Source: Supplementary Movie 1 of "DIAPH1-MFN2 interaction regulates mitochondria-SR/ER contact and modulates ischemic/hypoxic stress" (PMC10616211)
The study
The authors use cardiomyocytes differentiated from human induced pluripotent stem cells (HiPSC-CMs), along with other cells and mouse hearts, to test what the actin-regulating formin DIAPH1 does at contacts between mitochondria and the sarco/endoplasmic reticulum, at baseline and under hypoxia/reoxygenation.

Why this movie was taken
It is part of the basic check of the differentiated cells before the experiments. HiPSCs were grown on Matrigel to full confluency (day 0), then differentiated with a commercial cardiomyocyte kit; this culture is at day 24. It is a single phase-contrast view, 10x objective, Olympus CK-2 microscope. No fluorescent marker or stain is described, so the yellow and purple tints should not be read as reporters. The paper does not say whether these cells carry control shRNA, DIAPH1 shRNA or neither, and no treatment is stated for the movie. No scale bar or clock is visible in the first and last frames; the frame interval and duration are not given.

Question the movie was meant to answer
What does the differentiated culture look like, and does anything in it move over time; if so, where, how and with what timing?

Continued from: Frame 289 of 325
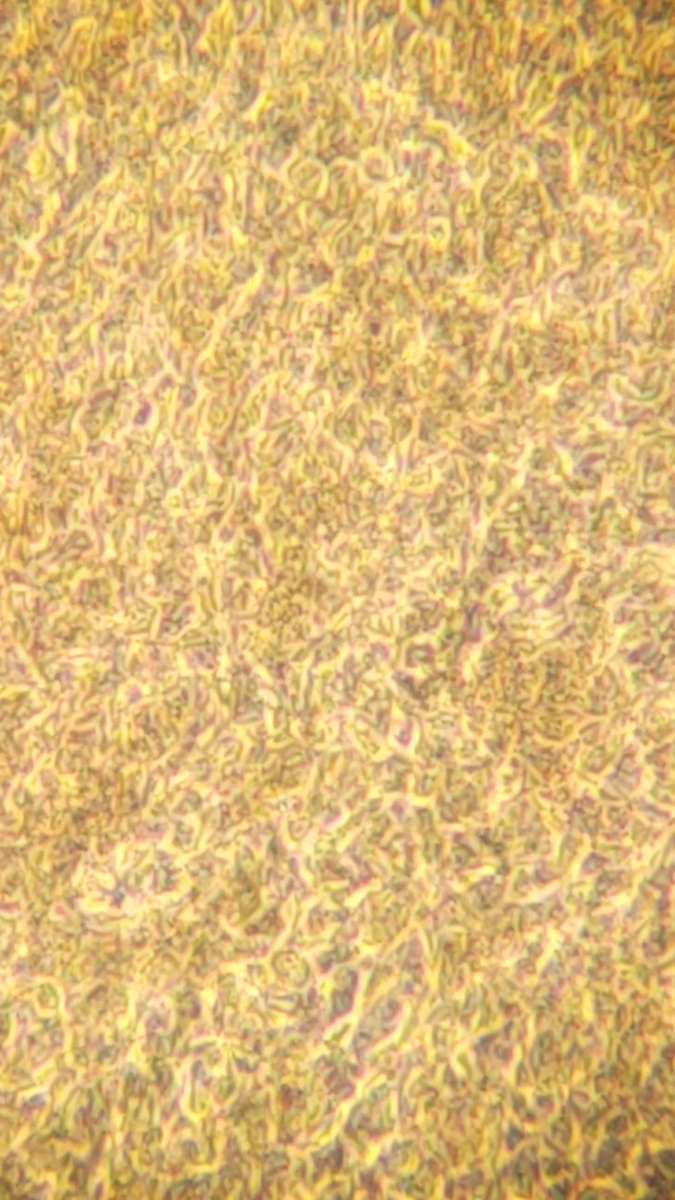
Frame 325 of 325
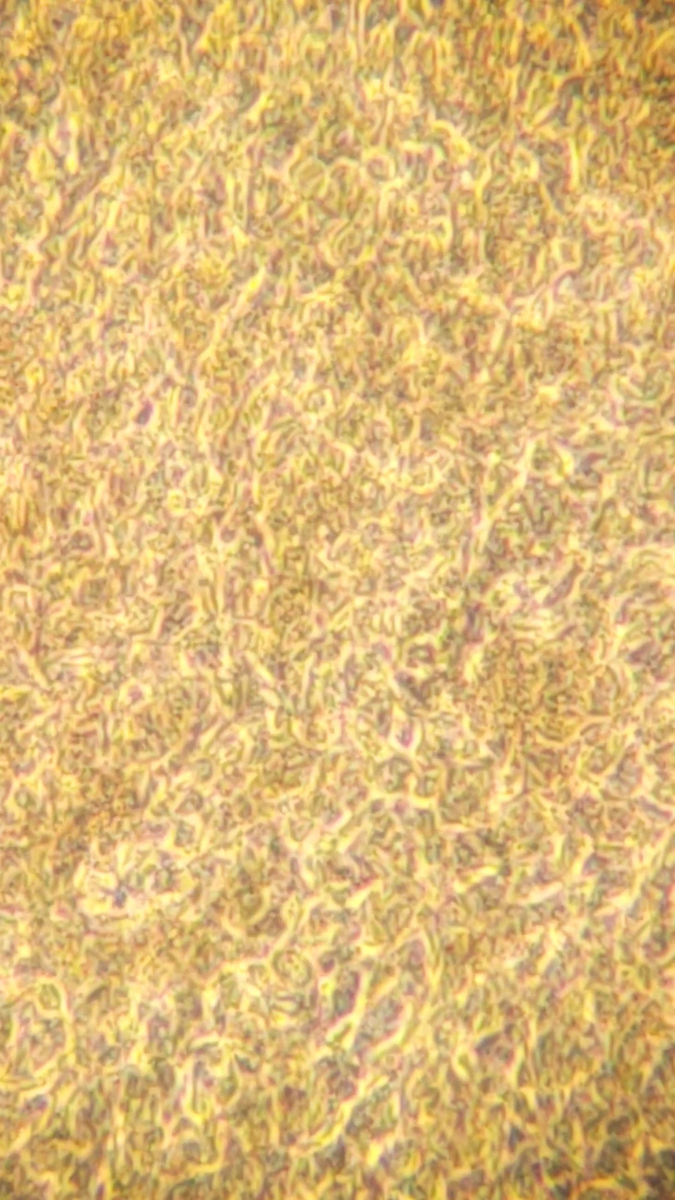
The sheet ends partway through the quick return stroke of its fourteenth visible excursion. One beat reaches its lower turning point near frame 297, with the rounded outlines lost from about 292 to 301. The cells then travel to the upper turning point near 307 and head back out without pausing. From about 315 the outlines fade again, the bright process thickens and the dark body narrows. The cells turn near 320, and at 325 the outlines are only partly restored.

Graded movement in both directions fits cross-bridges being recruited and released as calcium rises and falls, though calcium is not measured. If the quicker stroke is contraction, as its speed suggests, the movie stops during shortening rather than relaxation.

The bright-rimmed cluster shifts with the rest, while the cells near one side margin in the middle of the field again move least. The culture therefore behaves as rhythmic, elastically recoiling tissue, most simply explained by coupled beating cardiomyocytes. The movie cannot show which cells generate force, the rate in seconds, or what DIAPH1 contributes.

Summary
The culture is a confluent sheet of iPSC-derived cells that moves rhythmically and springs back, most simply explained by coupled beating cardiomyocytes, which is how the authors describe the movie. Fourteen excursions toward the lower edge peak about every 23 frames (22 to 24), first near frame 18 and last near 320, and the first is already starting by frame 7. Each carries the cells on average about a sixth of a rounded cell's width. Rounded cells in the upper sheet lose their outlines for about 10 frames each time, for example 106 to 115, 222 to 232 and 292 to 301. The movie ends during a return stroke.

The wave is smooth, with no long rest at either end. The stroke toward the upper edge takes about 10 frames and the opposite stroke about 13. Since contraction is usually the quicker phase in single iPSC-cardiomyocytes [PMC3984432], the upward stroke is probably contraction, but this is a guess. From other work, calcium entry and reticulum release activate myosin, SERCA and sodium-calcium exchange clear the calcium, and elastic elements restore length. Frames at the same phase, such as 18 and 297, nearly match, so repeated loading caused no visible slippage. Calcium, force and voltage are not measured.

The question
The movie answers most of it. The culture is a dense, continuous sheet of elongated and rounded cells, and all of the view moves, including the bright-rimmed cluster. Neighbours shift together and return about every 23 frames, with no drift in rhythm. Frames 5 and 18 show the two ends of the movement. A sliding or turning stage is an unlikely cause, because cells near one side margin move less than half as far as those opposite, shearing the sheet, and because cell outlines change with each cycle. Beating is thus well supported. Rate in seconds, cardiomyocyte purity, which end is systole, the cells generating force, conduction direction and any DIAPH1 effect remain unanswered.

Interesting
First, displacement is uneven: cells near one side margin in the middle of the field move least, while those opposite, the dark body and the bright-rimmed cluster swing widely. The quiet area may be firmly anchored, non-muscle, or balanced between opposing pulls. The difference is fairly certain, its cause is not. Displacement mapping with calcium imaging, then troponin T and vimentin staining, would separate these.

Second, the rhythm is steady and regions turn within about a frame of one another, suggesting one pacing source entraining the sheet. Regularity is well supported, but a single source is a guess: mechanical towing would also look synchronous, and in other sheets contraction began at several sites after excitation spread from one region [PMC7511828]. Voltage imaging over a wider field could locate the source, and a gap-junction blocker such as carbenoxolone should desynchronise the cells if coupling matters.

Third, rounded cells in the upper sheet lose and regain their outlines each beat, so they probably tilt or move through the focal plane, either contracting or riding on contracting cells below. The recurrence is certain, its cause is not. Fast volumetric imaging with membrane and calcium reporters would distinguish these, and blebbistatin should stop both by removing myosin force.

